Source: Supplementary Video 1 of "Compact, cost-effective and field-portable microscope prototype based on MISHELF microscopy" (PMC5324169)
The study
The authors build a small lensless holographic microscope that lights the sample with three lasers at once (infrared 780 nm, red 660 nm, blue 405 nm), records one hologram per camera snapshot and computes phase images. They test it on a resolution target, live swine sperm and flowing microbeads, and compare it with ordinary lensless holography using blue light alone.

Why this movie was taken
By file order it is the blue-only comparison, shown in positive phase contrast; the frames carry no label, and the three-wavelength version is a separate movie of the same kind. Live, unlabelled, diluted swine semen is in a counting chamber 100 µm deep. Grey level reports optical phase; there is no stain. Single panel, numerically reconstructed, about 300 × 300 µm; no scale bar or clock. Heads are about 6 × 9 µm and whole cells about 55 µm long. About 10 ms per recorded frame, 2 s in total, played slowed at 12.5 fps; many file frames are duplicates.

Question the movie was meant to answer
How do swimming sperm heads and tails, and the background, appear over time in phase images made with blue light alone?

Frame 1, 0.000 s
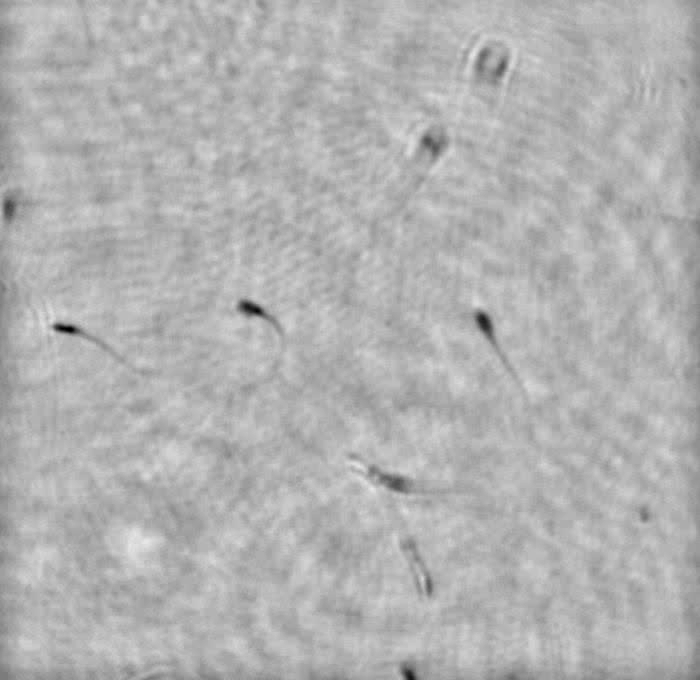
Boar sperm are self-propelled cells built from two main parts: a flattened head packed with highly condensed DNA, and a flagellum. Along the flagellum, dynein motors powered by ATP slide the axoneme's microtubules, and because the sliding is resisted and coordinated it becomes a bend that travels tailward. At this scale viscosity dominates, so a cell advances only while its tail keeps bending. The movie tests whether blue light alone can follow these heads and thin tails through a 100 µm deep suspension, using only the phase delay the cells impose.

Three sperm lie close to the reconstructed plane. Their dense heads delay light most and appear darkest, while their flagella fade along their length as they taper, and probably also where they leave focus, until they are lost in the mottled background. The central cell holds a strong, hook-like bend and its two neighbours have straighter tails, consistent with different beat phases or different motility, which one frame cannot separate. Two cells in the upper part of the chamber appear as ringed, blurred heads, and two below centre are streaked or doubled, so they probably swim or drift at other depths or are tilted. Whether any cell is swimming must come from later frames.

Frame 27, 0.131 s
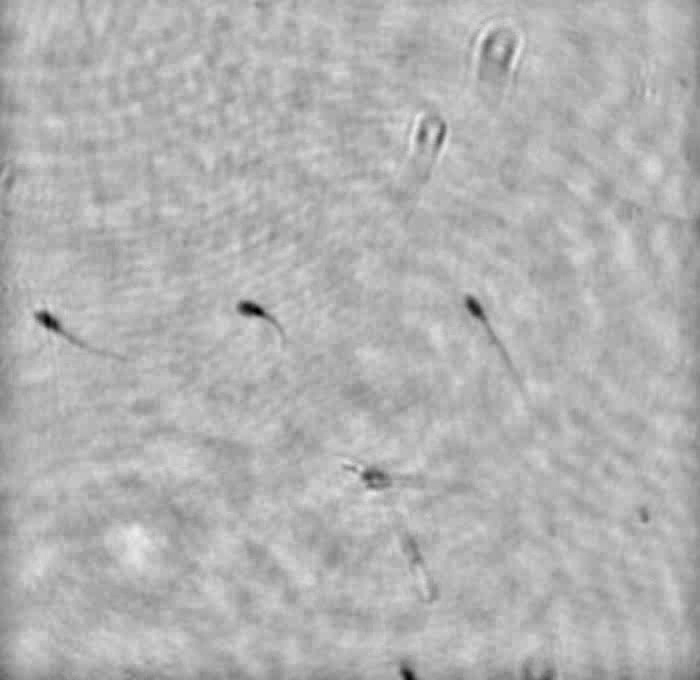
The sperm now separate into swimmers and cells that stay put. The outer two of the three sharp cells each advance head-first by about 7-8 µm in 0.13 s, roughly 55-60 µm/s, so their dyneins must be driving flagellar bends. The right-hand cell's head swings and its tail bends, then straightens again: sideways forces from the beat turn the head as the cell advances.

Both swimmers' heads also lose their contrast briefly. The left-hand head narrows, is brighter than background at 0.03-0.05 s and is dark and broad again by 0.08 s; the right-hand head splits into a pale outline at 0.05-0.07 s. Their tails stay visible, so the flattened heads are probably rolling through another orientation, although a focus change could contribute. The blurred upper pair and the streaked cell below centre also move head-first, so these out-of-plane cells are swimming too.

The central cell keeps both its position and its hook, so the bend is not a passing beat phase, as I had allowed. It is probably immotile or stuck, with a fixed bend whose cause is not visible. The elongated cell below centre also stays in place.

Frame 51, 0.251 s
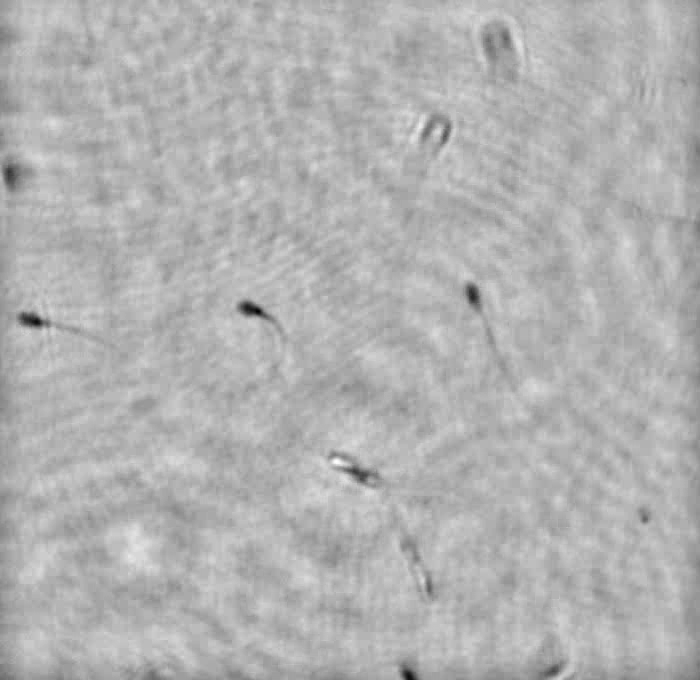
The two sharp swimmers keep driving forward while their heads roll about the long axis. The left-hand cell advances about 7 µm in 0.12 s, near 60 µm/s, and its flagellum curves, straightens and curves again; the right-hand cell covers about 5 µm as its head swings. Both heads thin, almost vanish near 0.17 s, then return dark and broad. The stationary central head stays dark throughout, so the change belongs to the swimmers. Repeated narrowing strengthens the rolling reading: out-of-plane beating probably turns the flattened head edge-on. That lengthens its optical path, so phase wrapping at 405 nm could cancel its dark contrast, though defocus remains possible.

The central cell holds its proximal hook, but a faint, curled distal tail intermittently appears. Weak distal motion or changing contrast could explain this, so I cannot call the whole flagellum still. The streaked cell below centre keeps advancing; the upper pair barely progress.

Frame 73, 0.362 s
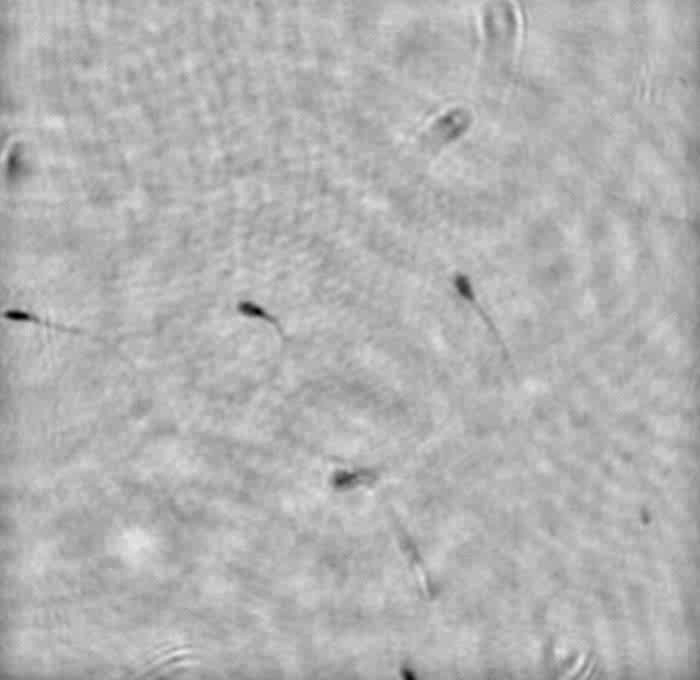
The swimmers' heads go through another fade-and-return cycle, and the two are out of step, so each cell is probably rolling under its own flagellar beat. The right-hand head turns bright near 0.29 s and is a pale outline by 0.307 s, then is dark again by 0.327 s. The left-hand head stays dark but narrow until 0.307 s, vanishes by 0.327 s, and returns still narrow. Disappearance bracketed by the narrow, probably edge-on view favours phase wrapping at 405 nm, though a depth change could still contribute. Both cells keep advancing throughout, about 5-7 µm in 0.11 s.

The upper pair, which I said barely progressed, now each move roughly 7 µm head-first, so they are active swimmers. The streaked cell below centre gains about 5 µm, and its head pales at 0.28-0.30 s and is dark again by 0.33 s, the same cycle in a third cell. The pale lobe beside its head keeps its place, so it is probably a separate object that the swimmer is passing. The hooked cell and the elongated one stay in place, still without signs of propulsion.

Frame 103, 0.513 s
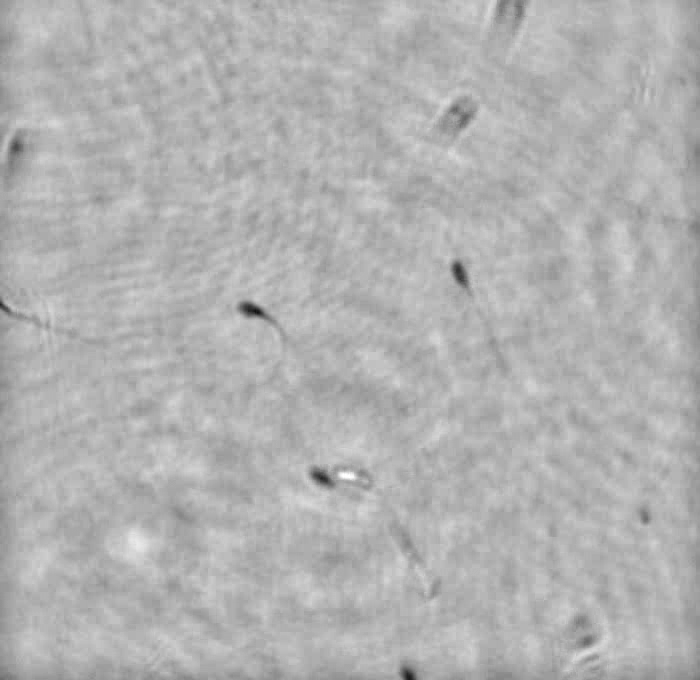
The swimmer below centre is pulling away from an object that stays put. Its dark head moves about 11 µm head-first in 0.15 s, near 75 µm/s, while the pale, ringed body behind it keeps its far end fixed. These are probably two overlapping objects, a swimmer passing a stationary, out-of-focus sperm or particle, although a swimmer's own midpiece distorted by defocus is possible. The swimmer's head becomes a pale double outline at 0.42-0.46 s and is dark again by 0.48 s.

The right-hand cell repeats its narrow, fade, return sequence, its head turning bright at 0.437 s. Fades near 0.17, 0.30 and 0.44 s are about 0.13 s apart, a regularity that favours beat-driven rolling over depth drift. If each fade is one edge-on view, with two per turn, the cell rolls about four times per second. Its head also leans one way at one fade and the other way at the next, as two opposite edge-on views of a turn would. The upper pair's lower cell also fades and returns while advancing.

The left-hand cell reaches the edge of the field with its flagellum curving. The hooked and elongated cells still show no propulsion.

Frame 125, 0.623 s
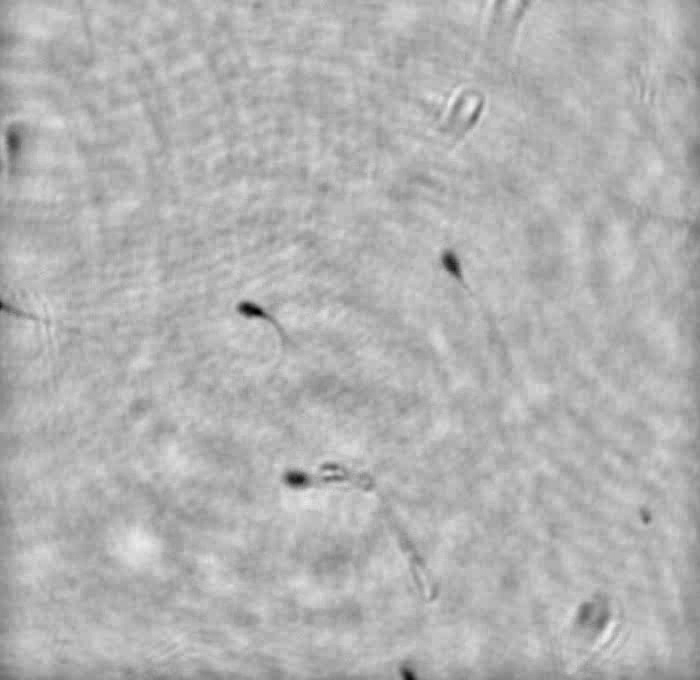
The swimmer below centre repeats the roll signature, which makes rolling likely to be general among the progressive cells. Its head breaks up and pales after 0.513 s, turns brighter than the background by 0.588 s, and is dark again by 0.603 s. That reversal fits phase wrapping at 405 nm better than loss of material, although overlap with the object behind may distort the intermediate views. Meanwhile the cell gains about 9-10 µm, near 85 µm/s, getting on for twice the right-hand cell's speed. The object behind keeps its far end fixed, which supports two separate objects; its flicker probably comes partly from the swimmer's tail crossing it.

The right-hand cell fades again near 0.56 s, extending the roughly 0.13 s rhythm, and then returns as a narrow head before broadening. A blurred cell at lower right advances about 7 µm, so it is probably an out-of-plane swimmer. The hooked cell's distal curl is clearer, but its head and proximal bend stay fixed.

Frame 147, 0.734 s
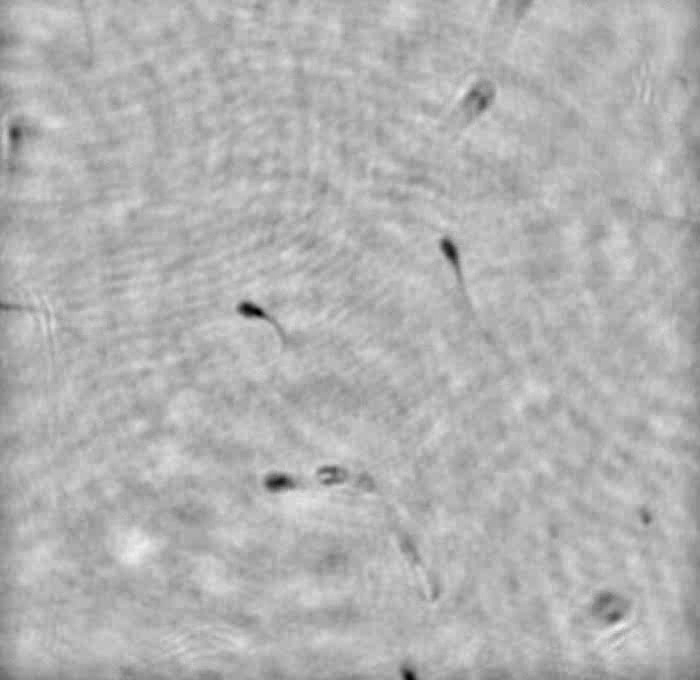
The swimmer below centre shows the beat's sideways force clearly: its head yaws by some 40° by 0.643 s and swings most of the way back by 0.658 s. Viscosity leaves no coasting, so the turn probably follows the flagellar bend almost instantly. The head then pales to brighter than background at 0.698 s and is dark by 0.714 s, about 0.11 s after its last reversal, consistent with repeated rolling. It gains about 9 µm, near 80 µm/s, so its speed is little changed and still well above its neighbour's. The ringed object behind keeps both lobes in place as the gap widens, further supporting two separate objects.

The right-hand cell narrows, turns brighter than background at 0.683 s, is a thin trace at 0.698 s and broadens again, keeping its roughly 0.13 s rhythm while advancing about 5 µm. The lower cell of the upper pair and the blurred lower-right cell move about 7 and 8 µm. The left-hand cell's head has now left the field. The hooked cell stays fixed and steadily dark.

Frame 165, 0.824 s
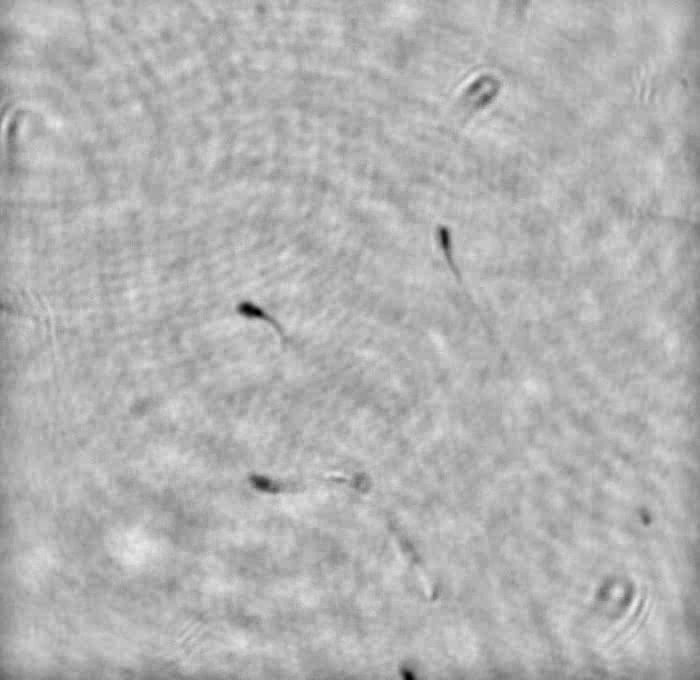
The two clear swimmers each pass another edge-on view without slowing, and the right-hand cell gives the best argument yet against a depth change. Its head narrows from about 0.764 s, then at 0.809-0.814 s turns brighter than background, and is dark again by 0.824 s. Its flagellum stays traceable right up to the neck throughout, so the whole cell has not left focus. Edge-on phase wrapping is therefore the more probable cause. The cell still gains about 5 µm, near 55 µm/s.

The swimmer below centre pales after 0.784 s, looks hollow at 0.794-0.814 s and is dark by 0.824 s. This comes about 0.1 s after its previous reversal, which supports a repeated roll as it advances about 7 µm. Behind it, only the nearer lobe of the stationary object flickers, probably because the swimmer's tail still overlaps it.

The blurred upper and lower-right cells keep moving, by about 4 and 6 µm. The hooked cell remains fixed and dark.

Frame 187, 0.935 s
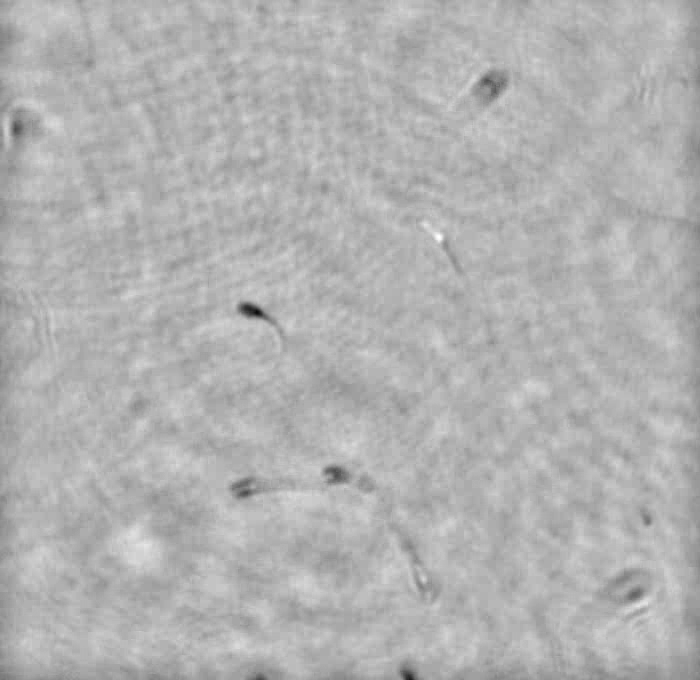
The two clear swimmers keep propelling themselves while their heads reverse contrast again. The right-hand head broadens by 0.859 s, narrows by 0.905 s, then is a pale trace at 0.915 and 0.935 s with its proximal flagellum still visible, so edge-on wrapping remains probable. It gains about 5-6 µm. The swimmer below centre advances about 7 µm; its head swings, pales at 0.915 s, and is dark but split by 0.935 s.

Both heads reverse together at 0.915 s, as they did near 0.70 and 0.81 s, so I should not have treated their rolls as independent evidence. Similar roll rates could coincide, or the cells could share a reconstruction effect. Against a shared effect, the upper blurred swimmer pales at 0.84-0.88 s, while both these heads are dark, and is dark when they reverse. The hooked cell's head stays dark throughout.

The near lobe of the stationary object alternates pale and dark about every 0.08 s without progressing. The swimmer's tail may still cross it, but a held sperm head rocking in place is now plausible.

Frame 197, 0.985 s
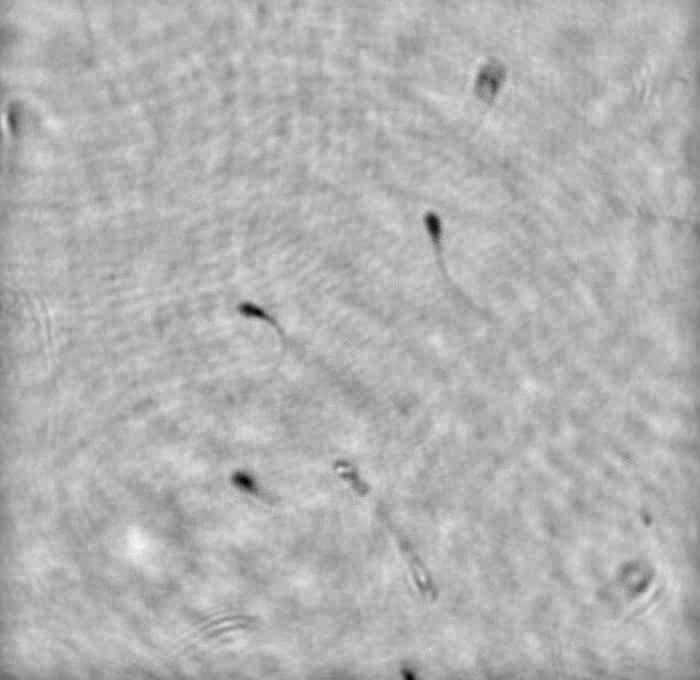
The two clear swimmers come out of their contrast reversal and show the beat steering their heads. The right-hand cell's head is dark and narrow by 0.945 s and broad by 0.970-0.985 s, as expected if it rolls from edge-on to face-on. It gains only about 2 µm in 0.05 s, its usual pace, and yaws by about 20-30° as its flagellum, now traceable well beyond the neck, takes up a bend.

The swimmer below centre mostly swings: its head moves to one side, back, and across again with extremes about 0.03 s apart, suggesting a beat near 30 per second, though the sampling is too coarse to be sure. Side-to-side motion hides most forward gain here.

The near lobe of the stationary object turns from broad and dark to narrow and pale by 0.970 s and stays so, while both swimmers' heads remain dark. This favours a held sperm head rocking edge-on, and weakens my suggestion of a shared reconstruction effect. The hooked cell remains fixed.

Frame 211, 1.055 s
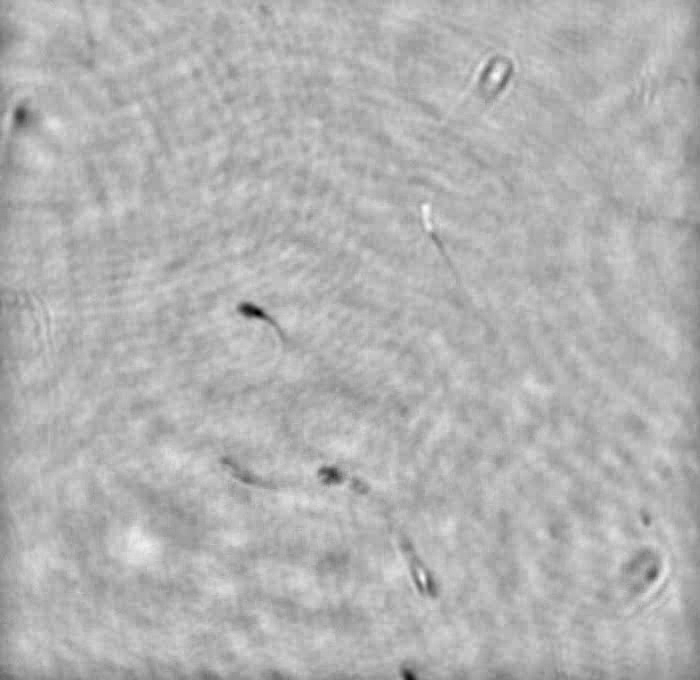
The two clear swimmers go from face-on to edge-on again while their flagella keep beating. The right-hand head stays broad until about 1.01 s, narrows by 1.030-1.045 s and is brighter than background at 1.055 s, about 0.13 s after its last reversal. Its proximal flagellum remains dark, and it advances roughly 3-4 µm. Its head also tilts to and fro about every 0.03 s as its tail alternates in curvature, giving a second cell with a probable beat near 30 per second.

The swimmer below centre yaws by some 40° and back, then thins and pales by 1.055 s. The upper-right blurred head turns pale-centred in that same frame, so a shared reconstruction effect cannot be dismissed. Against it, the hooked cell stays dark and the near lobe of the stationary object changes the opposite way, from pale to dark by 1.045 s. That lobe also shifts sideways by about 5 µm without its rear lobe following, which strengthens the reading of a held sperm head still being rocked, probably by its own tail.

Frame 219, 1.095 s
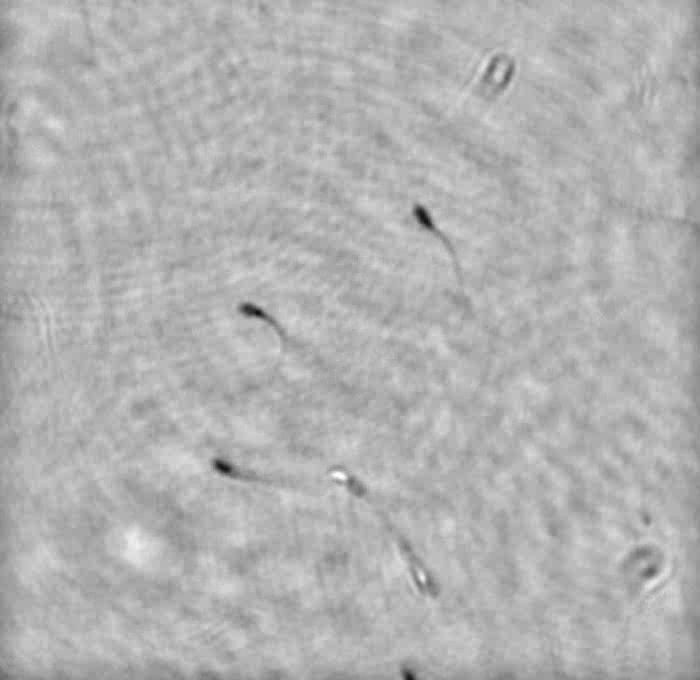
The two clear swimmers roll out of their contrast reversal one after the other, which weakens the idea that a reconstruction effect flips both. The lower swimmer's head is dark again by 1.075 s, when the right-hand head has only faded from pale to near-background grey; that head is dark by 1.090 s and broad by 1.095 s, as expected if it turns from edge-on to face-on. A simple phase wrap would jump rather than fade, so small focus changes or blurring within the head may contribute.

Both cells gain only about 2-3 µm in 0.04 s, still near 60 µm/s. The right-hand head yaws by about 20-30° between 1.090 and 1.095 s as its straight flagellum takes up a curve, consistent with the beat turning the head.

The stationary object's near lobe again changes the opposite way, dark until 1.070 s, broken at 1.075 s and bright by 1.090 s, while its rear lobe stays put. A held head still rocking remains probable. The hooked cell is unchanged.

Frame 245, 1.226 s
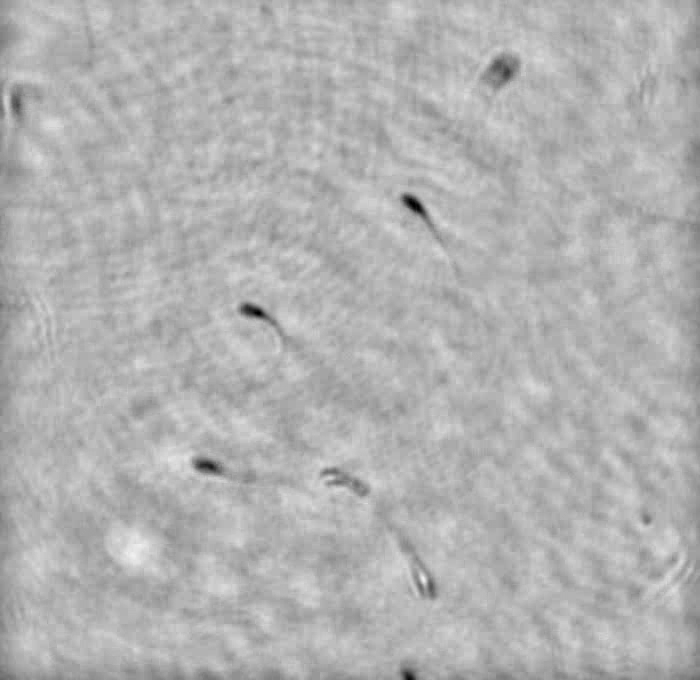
The two clear swimmers keep rolling as they advance, and their heads now differ at the same moment. The right-hand head is a thin trace from 1.166 s and breaks up at 1.196 s; at 1.206 s it is thin but dark, while the lower head is brighter than background. Both are dark and broader by 1.226 s. A shared reconstruction flip cannot explain that difference, so separate rolls at similar rates are more probable. The lower cell's reversal comes about 0.15 s after its last, so its roll is less regular than I implied. The right-hand cell gains about 7 µm, near 50 µm/s, and the lower one about 10 µm, near 75 µm/s.

The stationary object's near lobe goes bright, dark, bright, dark, cycling in roughly 0.09 s while its rear lobe stays put. The departing swimmer's head is now about a cell length away, so its tail should scarcely reach the lobe; this favours a held head rocking under its own power.

The hooked cell's faint distal arc repeatedly shows the same curve, suggesting a stiff, curled tail.

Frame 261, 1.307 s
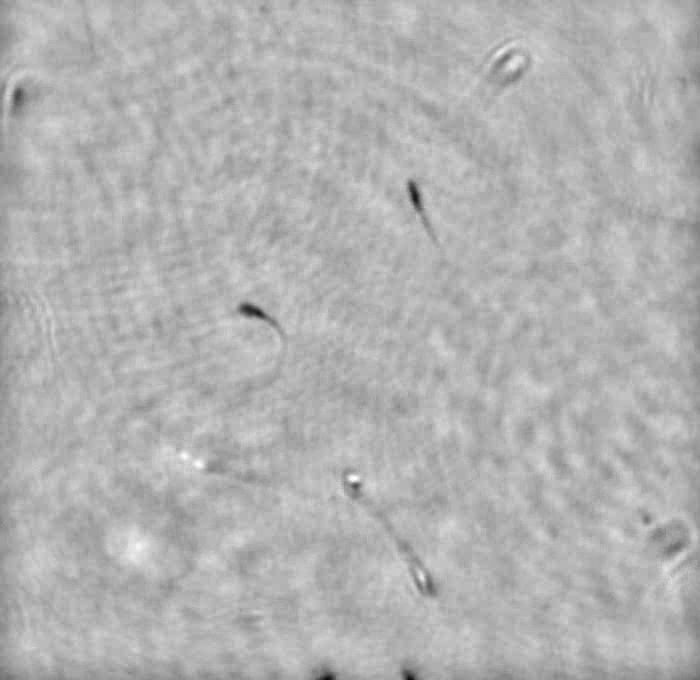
The clear swimmers keep driving forward, the right-hand cell by about 4 µm and the lower one by 5-6 µm, as their heads pass through different phases. The right-hand head swings by some 40° by 1.266 s and partly back, then narrows but stays dark. The lower head, dark until 1.291 s, is bright spots by 1.307 s, about 0.1 s after its last reversal, while its proximal flagellum stays dark, as expected for an edge-on roll.

The flickering stationary object now looks connected to the elongated cell. By 1.307 s its two lobes have given way to one compact, bright-centred lobe, joined by a thin line to the elongated head about 50 µm away, close to one sperm length. My reading of a separate held head therefore weakens: it may be that cell's coiled, still active distal flagellum, although two overlapping sperm remain possible.

The hooked cell's distal arc is clearer but unmoved. The blurred lower-right cell, still swimming near 65 µm/s, is now at the right margin.

